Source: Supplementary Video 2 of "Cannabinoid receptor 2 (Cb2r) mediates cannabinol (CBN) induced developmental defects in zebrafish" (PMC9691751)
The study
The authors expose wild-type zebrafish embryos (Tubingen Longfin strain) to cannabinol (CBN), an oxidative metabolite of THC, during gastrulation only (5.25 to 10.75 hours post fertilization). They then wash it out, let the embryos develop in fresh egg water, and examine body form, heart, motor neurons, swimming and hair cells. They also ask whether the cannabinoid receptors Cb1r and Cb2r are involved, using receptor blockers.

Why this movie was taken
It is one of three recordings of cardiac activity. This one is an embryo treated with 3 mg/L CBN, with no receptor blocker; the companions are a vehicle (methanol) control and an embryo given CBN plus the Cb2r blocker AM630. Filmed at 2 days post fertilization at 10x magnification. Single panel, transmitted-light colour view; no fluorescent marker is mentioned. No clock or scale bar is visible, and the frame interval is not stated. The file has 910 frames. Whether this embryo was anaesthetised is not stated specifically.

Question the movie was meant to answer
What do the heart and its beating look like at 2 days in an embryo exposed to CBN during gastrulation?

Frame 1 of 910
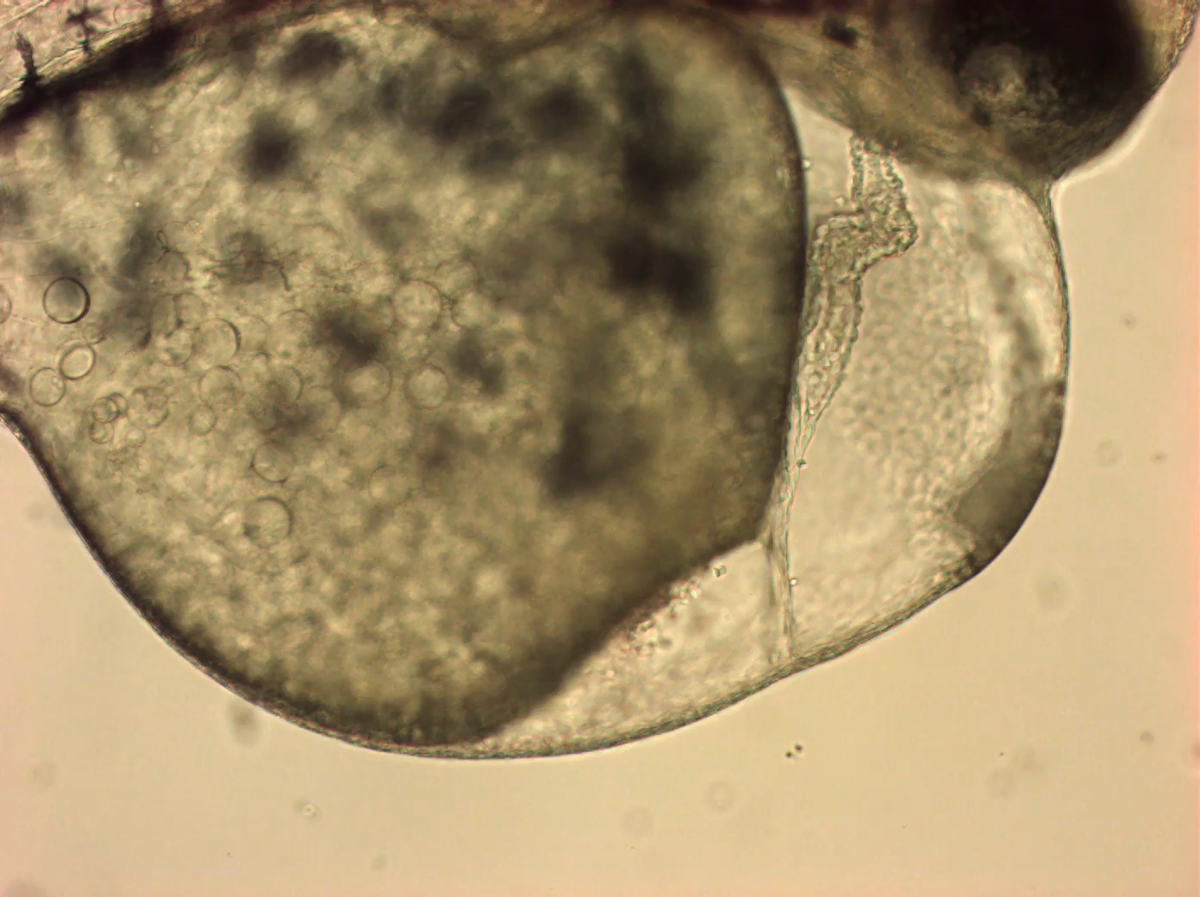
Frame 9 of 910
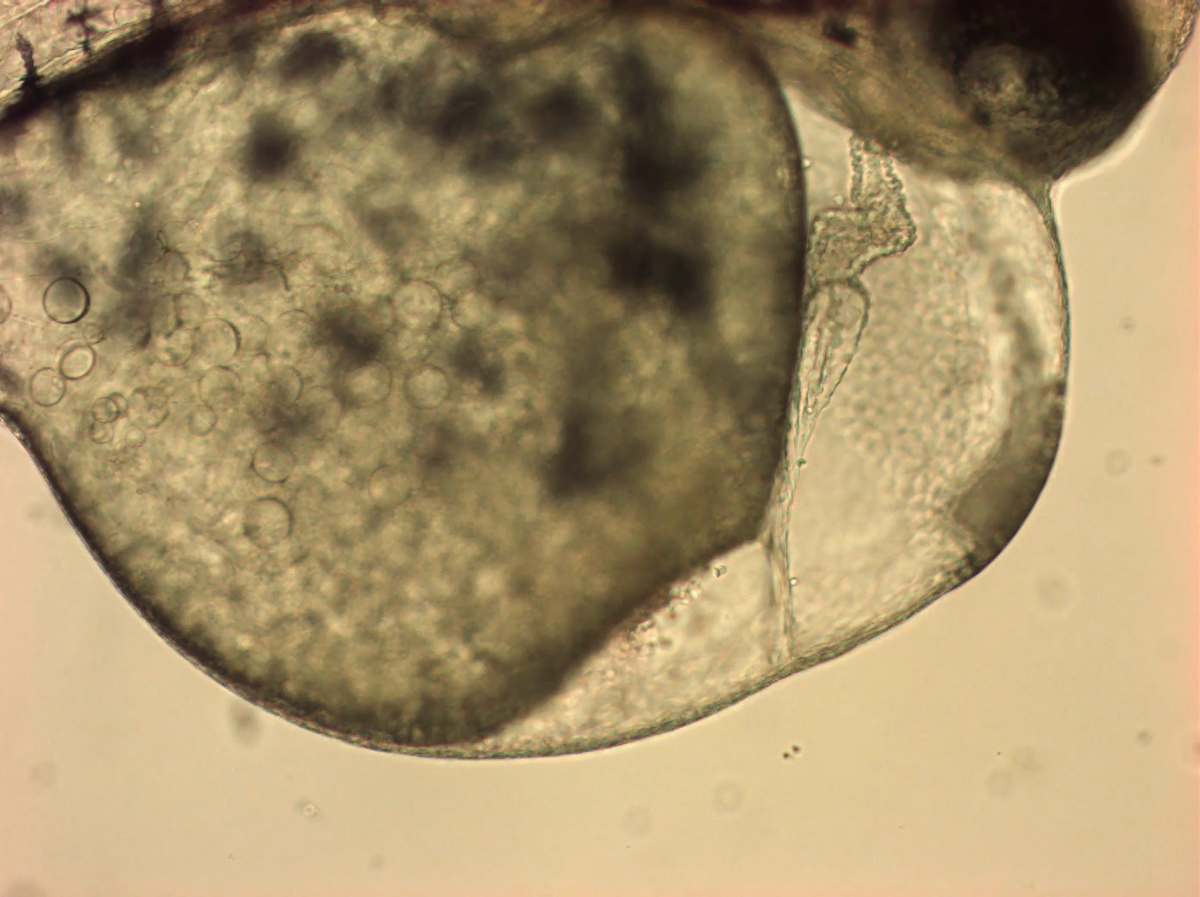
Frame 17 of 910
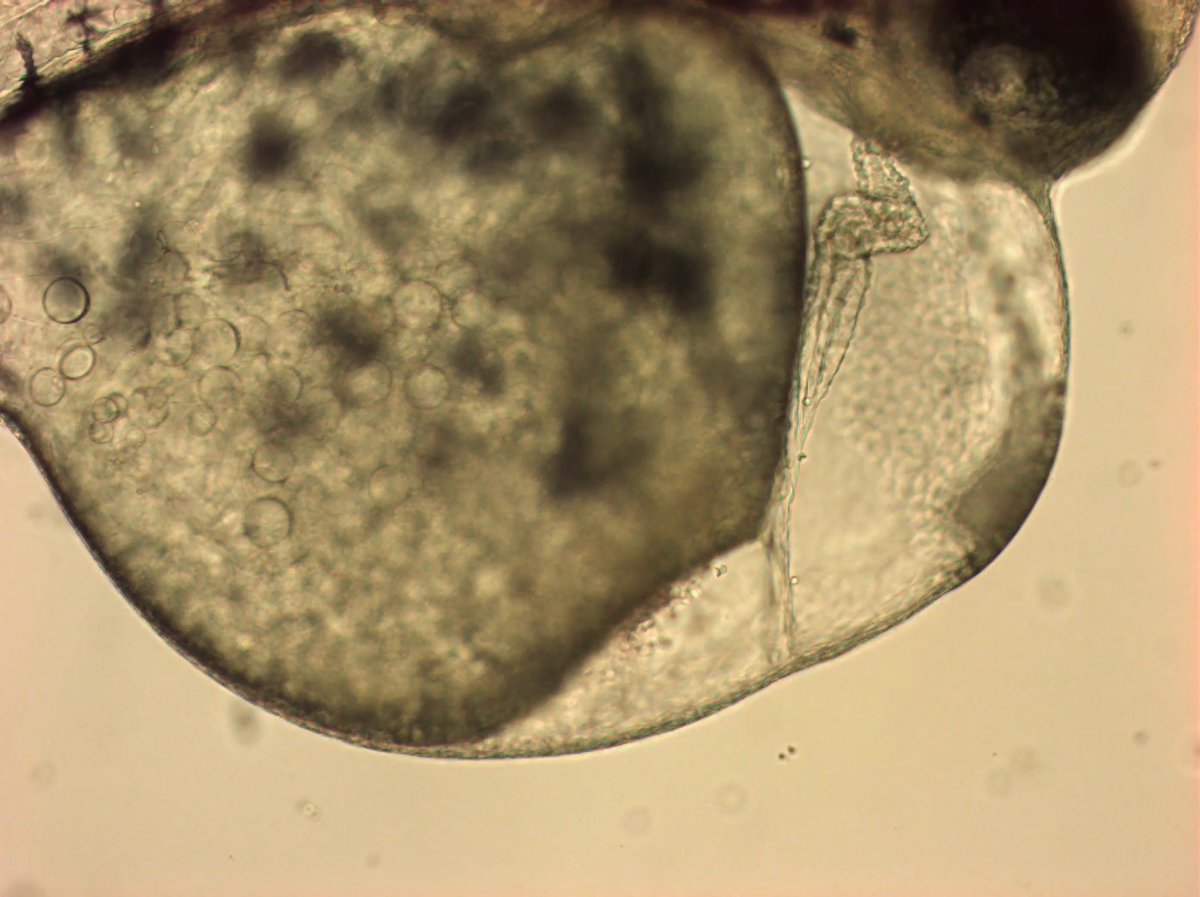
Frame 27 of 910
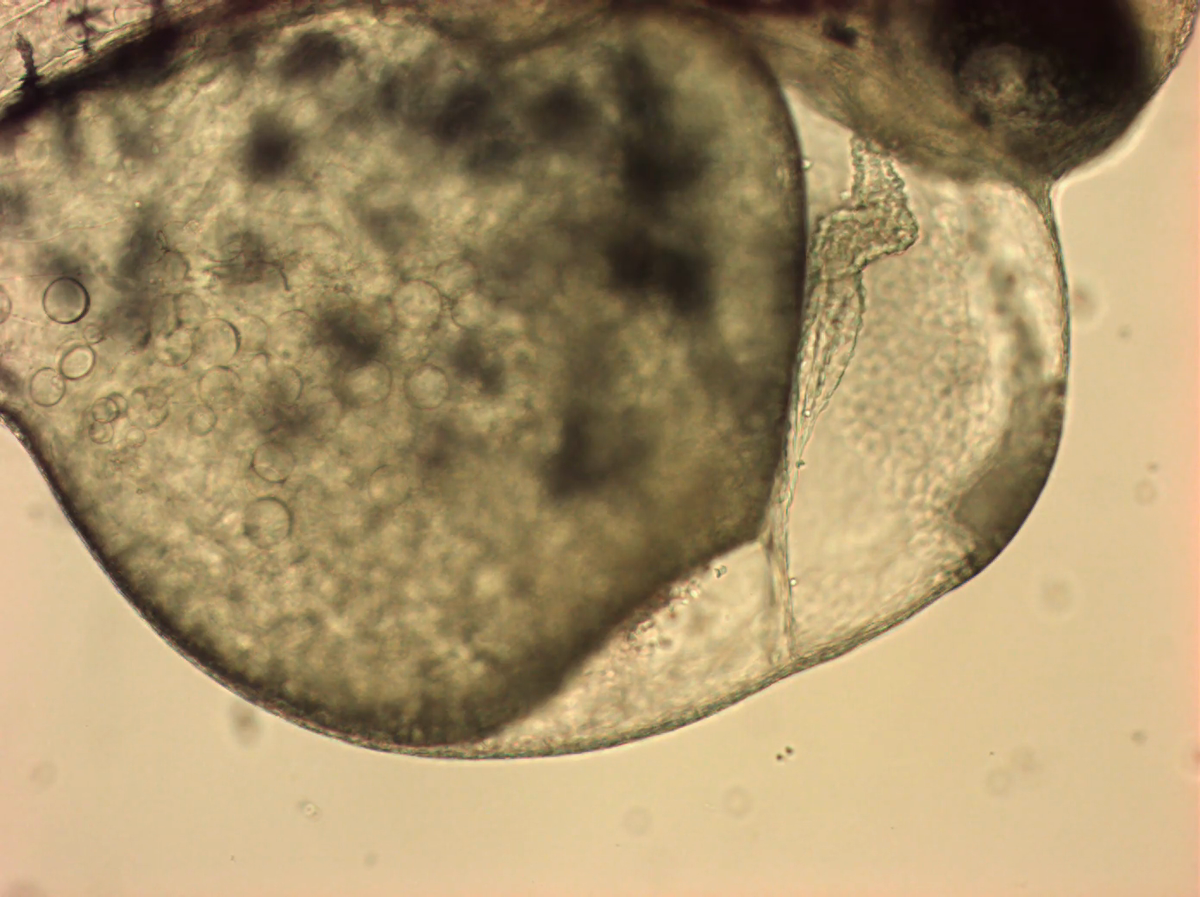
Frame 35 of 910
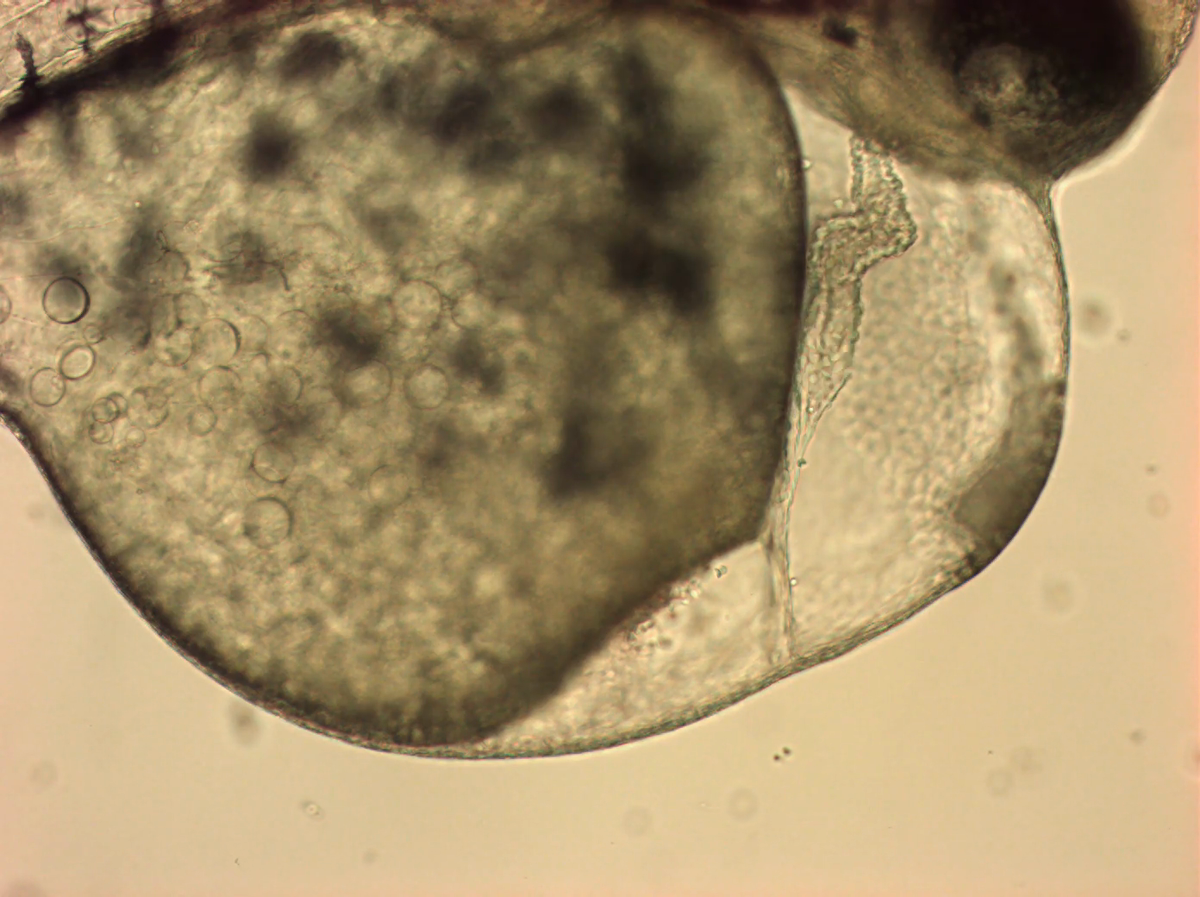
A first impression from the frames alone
The heart's inflow may be closed, so the pump has nothing to fill from. Frames show the atrium narrowing to a very thin strand with no resolvable lumen and no cells travelling in it. The round cells lie beyond the strand's far attachment, in a different space. The ventricle never visibly swells. Established: at this age blood normally enters through a broad sinus venosus from the common cardinal veins on the yolk. Inference: absent circulation could come from a collapsed or never-connected inflow tract, even with working muscle. This is a distinct hypothesis from weak contraction or a leaky canal. A lumen too thin to resolve, or a vein out of focus, remains possible.

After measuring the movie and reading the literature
Beating heart cut off from its blood supply
In the one cannabinol-treated zebrafish embryo filmed, the heart beats regularly but its visible entrance is a strand thinner than a blood cell and the blood cells behind it stay still, whereas blood streams into the heart in the two comparison embryos; whether the entrance is truly closed was not tested.

What cannot be settled comes first. Closure of a heart's inlet needs a tracer or a vessel marker, and its cause needs earlier time points. This movie has neither, and only one embryo given CBN alone was filmed.

At two days a zebrafish heart should fill through a wide venous funnel on the yolk. Both comparison embryos show it: cells stream up a broad channel in the vehicle control and crowd into the atrium in the CBN plus AM630 embryo.

The CBN embryo differs. In a swollen pericardial sac, a small, almost straight heart tapers into a strand that runs to a partition at the body wall. The strand is about 8 px between its edges at its narrowest; blood cells are about 10-14 px. No cell passage was detected in 0 of 26 complete beats. That null has a limit: synthetic cells of strong contrast were found in 26 of 26 beats, but small cells of moderate contrast in only 8, and faint ones almost never. The clump of cells behind the partition stayed still in 26 of 26 beats (at most 0.24 px), while a bead on the strand moved 5.24 px per beat. Chamber redness varied several times less than in the comparison hearts.

Several results cut against the first reading. The strand has two bright edges and a pale core, so a slender lumen is possible. The control inflow also scored fairly high in the texture test (0.873), so that test contrasts mainly with the AM630 embryo. Pool texture changes slowly over the movie. The atrium contracts in a clear wave, and the ventricle's outline changes by about 15%, near tracing error, so fluid may shuttle inside.

A still pool follows from any arrested circulation. Stretch by oedema, collapse after pump failure and failure to form the inlet could look alike here. I favour an acquired narrowing (inference), because stretched, string-like hearts with oedema and lost circulation are known: gsk3 morphants with blood pooling (the nearest), beta-lapachone and dioxin, where oedema is thought secondary.

The source paper reports oedema, slower heart rate and largely normal hearts with Cb2r blockade; in the text and figures read I found nothing on inflow or circulation. Its supplementary figure images could not be opened. This embryo beats at half the control's rate in kept frames, if frame rates match, against about a fifth in the paper's means, so it may be a severe example.

The result is a measured, unreported detail in one embryo, of a familiar kind.

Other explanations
1. Weak pump first, with the inflow still patent and merely unfilled: for, small change in ventricle outline and a beat half the control's rate in kept frames; against, the atrium contracts as a coordinated wave. Untested; 0.2. It may also be the upstream cause of the acquired narrowing. 2. Primary failure of venous-pole formation or connection: the movie has no earlier stages; 0.1. 3. Few blood cells with plasma flowing through a narrow open strand: for, pool pale (log R/G 0.01-0.03 against 0.30 in AM630) and a pale core in the strand; against, the cells present do not move with the beat; about 0.2 as a contributor. 4. Another vein out of focus or behind the yolk: against, no beat-locked redness of control size in the heart; would miss cell-free plasma; 0.1. 5. Outflow obstruction: cannot be judged from this view. These overlap and need not sum to one.

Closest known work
NEAREST, PMC1988812 (passages opened): gsk3a and gsk3b morphants have thin, string-like, unlooped, stretched hearts with pericardial oedema and blood pooling, in some already at 2 dpf, and no circulation in gsk3b morphants. Same overall form; differs in cause, and the passages read do not measure the inlet. PMC3197495 (passages opened): beta-lapachone gives linear heart, oedema, few or no circulating erythrocytes; dextran stayed near the injection site for at least 16 min. PMC3240621 (passages opened): dioxin gives stretched string-like heart, oedema, lost flow; oedema called probably secondary to heart failure. PMC6043604 (passages opened): THC or CBD in gastrulation gives cardiac oedema and slow heart; no inflow mention in the passages read. PMC8633111 (abstract only): cyclosporine A, oedema, slower flow, longer sinus venosus-bulbus distance. LEFT AS NEW: only that this end state appears in one embryo given CBN during gastrulation, with the narrow inlet and still cells measured.

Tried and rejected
Spike-in test of the strand: the null (0 of 26 beats) is blind to small or faint cells, so the no-passage claim was lowered from 0.9 to 0.8. Red/green ratio in strand and pool as a flow signal: the strongest peak was a 2-frame periodic artefact, so only chamber amplitudes were used. Long-lag texture loss: control yolk decays too and registration is imperfect. Hand outlines of the ventricle: about 15%, near tracing error. Phase correlation at y 385-425 of the strand gave implausibly small motion, probably because the yolk edge dominated; the isolated bead was used. Beats per minute not given, as the frame rate is unknown. Searches on inflow closure found no direct match. Supplementary figure pages could not be shown.

